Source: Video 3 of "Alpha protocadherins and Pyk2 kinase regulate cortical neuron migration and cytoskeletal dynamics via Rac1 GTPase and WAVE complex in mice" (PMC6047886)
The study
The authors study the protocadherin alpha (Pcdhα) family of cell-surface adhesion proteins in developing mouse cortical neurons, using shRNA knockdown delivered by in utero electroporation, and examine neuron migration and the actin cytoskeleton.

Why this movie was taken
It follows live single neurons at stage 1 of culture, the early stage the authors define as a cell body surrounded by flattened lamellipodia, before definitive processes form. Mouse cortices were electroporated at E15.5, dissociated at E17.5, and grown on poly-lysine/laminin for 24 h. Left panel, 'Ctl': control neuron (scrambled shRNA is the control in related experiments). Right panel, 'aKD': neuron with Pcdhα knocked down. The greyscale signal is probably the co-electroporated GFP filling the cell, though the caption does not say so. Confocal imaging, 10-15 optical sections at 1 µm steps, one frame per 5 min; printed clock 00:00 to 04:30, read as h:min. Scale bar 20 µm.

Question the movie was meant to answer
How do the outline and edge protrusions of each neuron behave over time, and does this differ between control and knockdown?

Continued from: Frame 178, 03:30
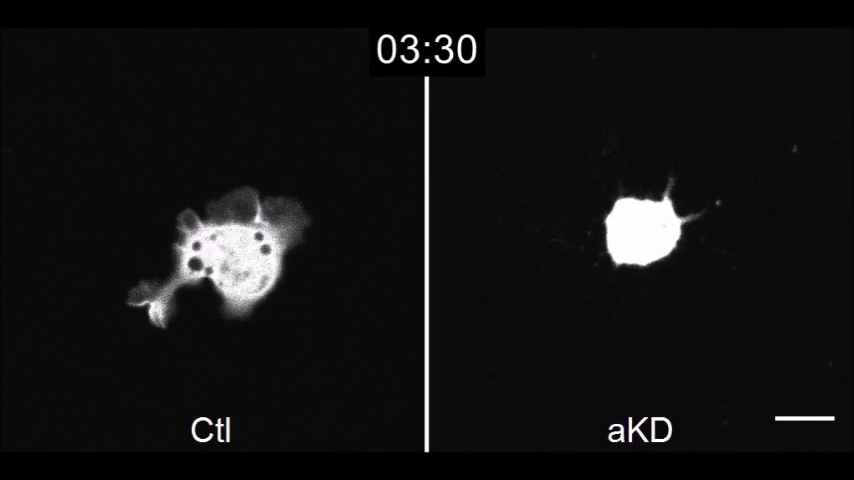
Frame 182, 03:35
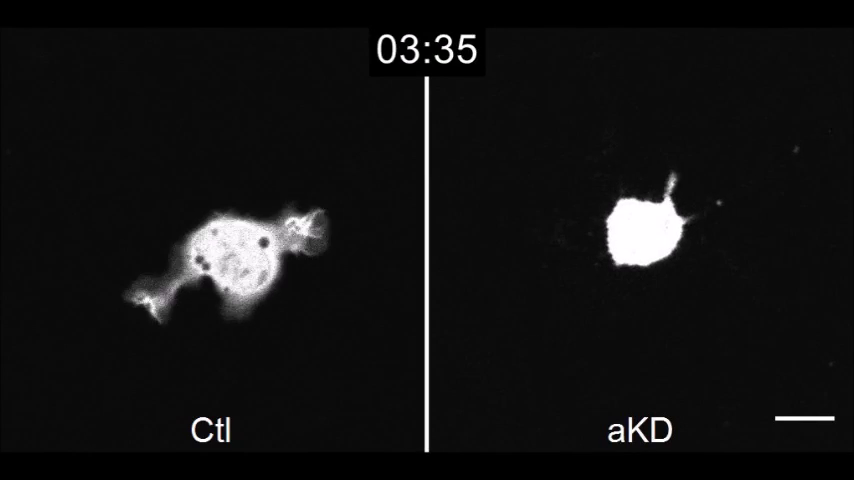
The control neuron withdraws its flank sheets within five minutes and concentrates protrusion at its two ends, so the two-ended axis it has kept throughout stands out again. The sheets, about 12 µm deep at 03:30, shrink to a low fringe, while the corner reaches about 6 µm farther out as a short arm with crumpled bright folds and a thin fan. Retrograde flow or myosin probably wins along the flank while Rac–WAVE–Arp2/3 assembly persists at the corner. The extension's two lobes become one dim fan crossed by a bright ruffle, and thick cytoplasm draws inward beside its neck, leaving a dim lamella.

Two voids near the corner become one of about 4 µm, and three near the neck become two of about 3 µm, the 5 µm one shrinking or vanishing. Fluid loss, reopening, fusion or focal drift could explain this; the flank collapse leaves no clear new void.

The knockdown neuron's upper spike thickens and brightens without clear lengthening as its side spike fades, suggesting that cytoplasm shifts in and out of standing spikes, but it opens no sheet.

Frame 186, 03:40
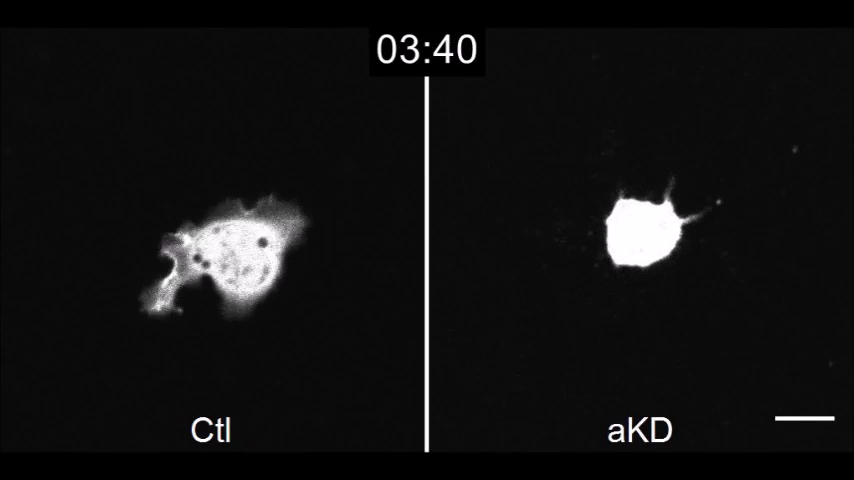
The control neuron spreads protrusion back along the upper flank within five minutes while both ends draw in, so its two-ended axis is less marked but not lost. Two joined, ragged lamellae about 8 µm deep open on the nearly bare flank, while the corner arm draws back about 6 µm and its crumpled folds become a smooth, dim fan. Rac–WAVE–Arp2/3 assembly has probably restarted along the flank as the corner relaxes or retracts. The long extension's reach falls by about 3 µm, and a bright-edged lobe appears at its junction with the flank. Between lobe and tip, the edge forms a smooth, bright-rimmed concave arc, perhaps a contractile edge held between two adhesive sites, though a folded sheet could look similar.

The corner void and the two neck voids keep nearly the same size and place, supporting sealed compartments; the vanished folds leave no obvious new void.

The knockdown neuron's upper spike thins, its side spike brightens and its short third spike becomes easier to see, but no sheet opens.

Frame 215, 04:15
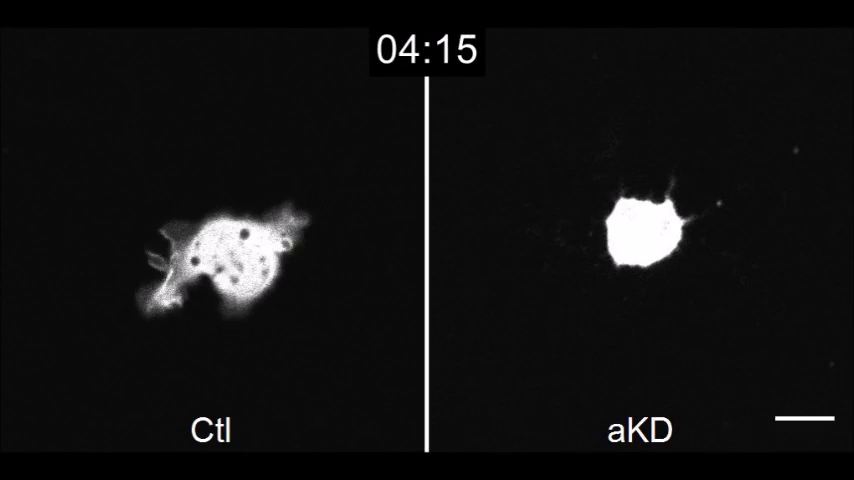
The control neuron keeps relocating its protrusions and probably keeps drinking through them. At 03:45 a flattened void about 7 µm long lies just beneath the flank edge; by 03:50 it is gone as the flank sheet withdraws to the corner, so it was probably an unsealed pocket. A thin process about 10 µm long now stands at the flank–extension junction. By 03:55 sheets reopen along the flank, a looped, bright-edged lobe fills that junction, and the extension broadens into a fan. Thin processes and ruffles keep recurring at the junction, supporting a persistent actin-assembly site, perhaps Rac–WAVE driven.

The lobe is gone by 04:00, and a void of about 4–5 µm lies beneath its site, probably a new macropinosome; a single, smaller void remains by 04:05, consistent with fusion or fluid loss. The extension then folds into a bright ridge ending in a ring at 04:05 and looped ruffles at 04:10. By 04:15 the flank is bare and the corner narrowed, while the junction carries a lamella and folded loops. A bright-rimmed ring about 4 µm across sits at the corner's base, possibly a closing cup, though a ruffle seen end-on could look similar.

The knockdown neuron's upper spike fills and then thins with little change in length, and its side spike fades; no sheet opens.

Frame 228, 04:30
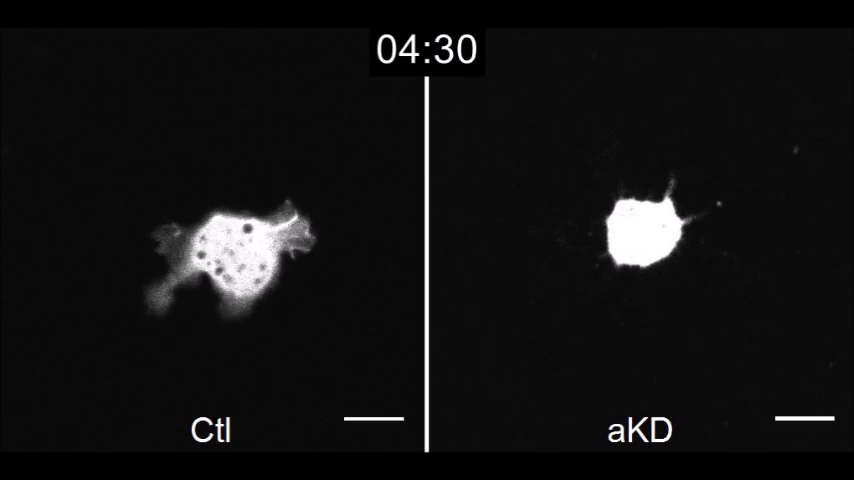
The control neuron ends as it began, testing its edge at several sites; its long extension is still there but a few micrometres shorter than at the start, so it has not grown out as a neurite. By 04:20 the junction lamella and its loops have collapsed onto the extension's neck, while the corner fan spreads and raises an upright ruffle. By 04:25 the corner has crumpled into bright folds; by 04:30 it is a lobed fan and a new lamella about 12 µm deep has opened at the junction, consistent with local Rac–WAVE–Arp2/3 assembly restarting.

The collapse leaves a tailed void beside the older neck void. It is gone by 04:25, when its neighbour looks slightly larger, so fusion is possible, as is reopening. The corner's ring from 04:15 vanishes without leaving a clear void, and another comes and goes similarly, favouring ruffles or unsealed cups.

The knockdown neuron's upper spike fills and thickens by 04:25, then thins, without growing longer, and no sheet opens in 4.5 hours. Its spikes stand and refill but no sheet is built, fitting a link from Pcdhα to Rac and WAVE, though one cell per condition cannot establish that or exclude poor health.

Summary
A stage 1 neuron explores its surroundings by building and withdrawing thin actin sheets, probably through local Rac–WAVE–Arp2/3 assembly opposed by retrograde flow and myosin. The control neuron did this throughout while its cell body drifted only 2–3 µm. It replaced roughly a tenth of its footprint every five minutes, yet total area stayed near 1,400 µm², so gains and losses balanced. Flank sheets opened at 00:25, 00:45, 01:05 and 01:30, one lasted from 02:15 to about 02:35, and others followed at 02:45 and 03:30. The two ends of its long axis were present at every time point, although the sheets on them came and went and the long extension did not lengthen. Changes at the flank, corner and extension were nearly uncorrelated from frame to frame, favouring partly independent local control over strict alternation or a single wave. Thin processes arose near 01:45–02:05, 02:55 and 03:50, but none became a lasting neurite. Voids repeatedly appeared beneath recently folded edges. Some rounded and persisted, probably as macropinosomes; others vanished within five minutes, probably as pockets that reopened or emptied. The knockdown neuron stayed compact at about 600 µm². Its few spikes kept nearly fixed positions and lengths and repeatedly brightened and thickened, as at 01:30, but it opened no visible sheet.

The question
The movie answers partly. The two neurons clearly differ: the control gains about 130 µm² of new ground every five minutes, whereas the knockdown gains about 18 µm², much of it probably image noise along its rim, and its area varies by only a few per cent. This fits a need for Pcdhα in lamellipodial protrusion. Two routes are known from other work: Pcdhα recruits the WAVE complex, and it restrains Pyk2, which otherwise inhibits Rac1 (PMC7811963). The movie cannot tell them apart. There is one cell per condition, actin and WAVE are not shown, and no rescue is included. Late attachment, poor health or different spreading before filming could contribute. In the study's companion movie of stage 2 neurons, again one per condition, the control repeatedly opens broad fans on its neurites, while the knockdown lengthens neurites and sends out long thin processes without a comparable fan. That makes general ill health a less complete explanation, but does not exclude it here.

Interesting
First, the control neuron may drink through its ruffles: a void appeared under a collapsed cup-like lobe at 02:05, and the void born near 01:00 rounded, moved inward and shrank from about 6.5 to 4.5 µm over the half hour from 01:10. Confidence is moderate, because closure was not captured. In macrophages, cups that fail to seal can round up and then collapse back into the surface (PMC8355319), so short-lived voids should not be counted. Fluorescent dextran with a membrane marker and faster imaging would test it; saturation hides any voids in the knockdown.

Second, control protrusions recur at the corner, upper flank and flank–extension junction, while the opposite margin changes several times less, with a small lower lamella and only brief fringes or folds at 00:45, 02:25 and 03:00. This could reflect early polarity or uneven adhesion. Confidence is high for the pattern, low for its cause. Rac and adhesion reporters, with imaging until neurites form, would test whether these sites predict neurites.

Third, knockdown spikes fill and empty at nearly fixed positions and lengths without widening. They could be stable actin bundles that survive when branched actin is weak, or retraction fibres into which cytoplasm flows; swinging through the focal planes could also brighten them. Confidence is low. An actin reporter, Arp2/3 inhibition of controls, and rescue with normal or WAVE-binding-deficient Pcdhα would test this.

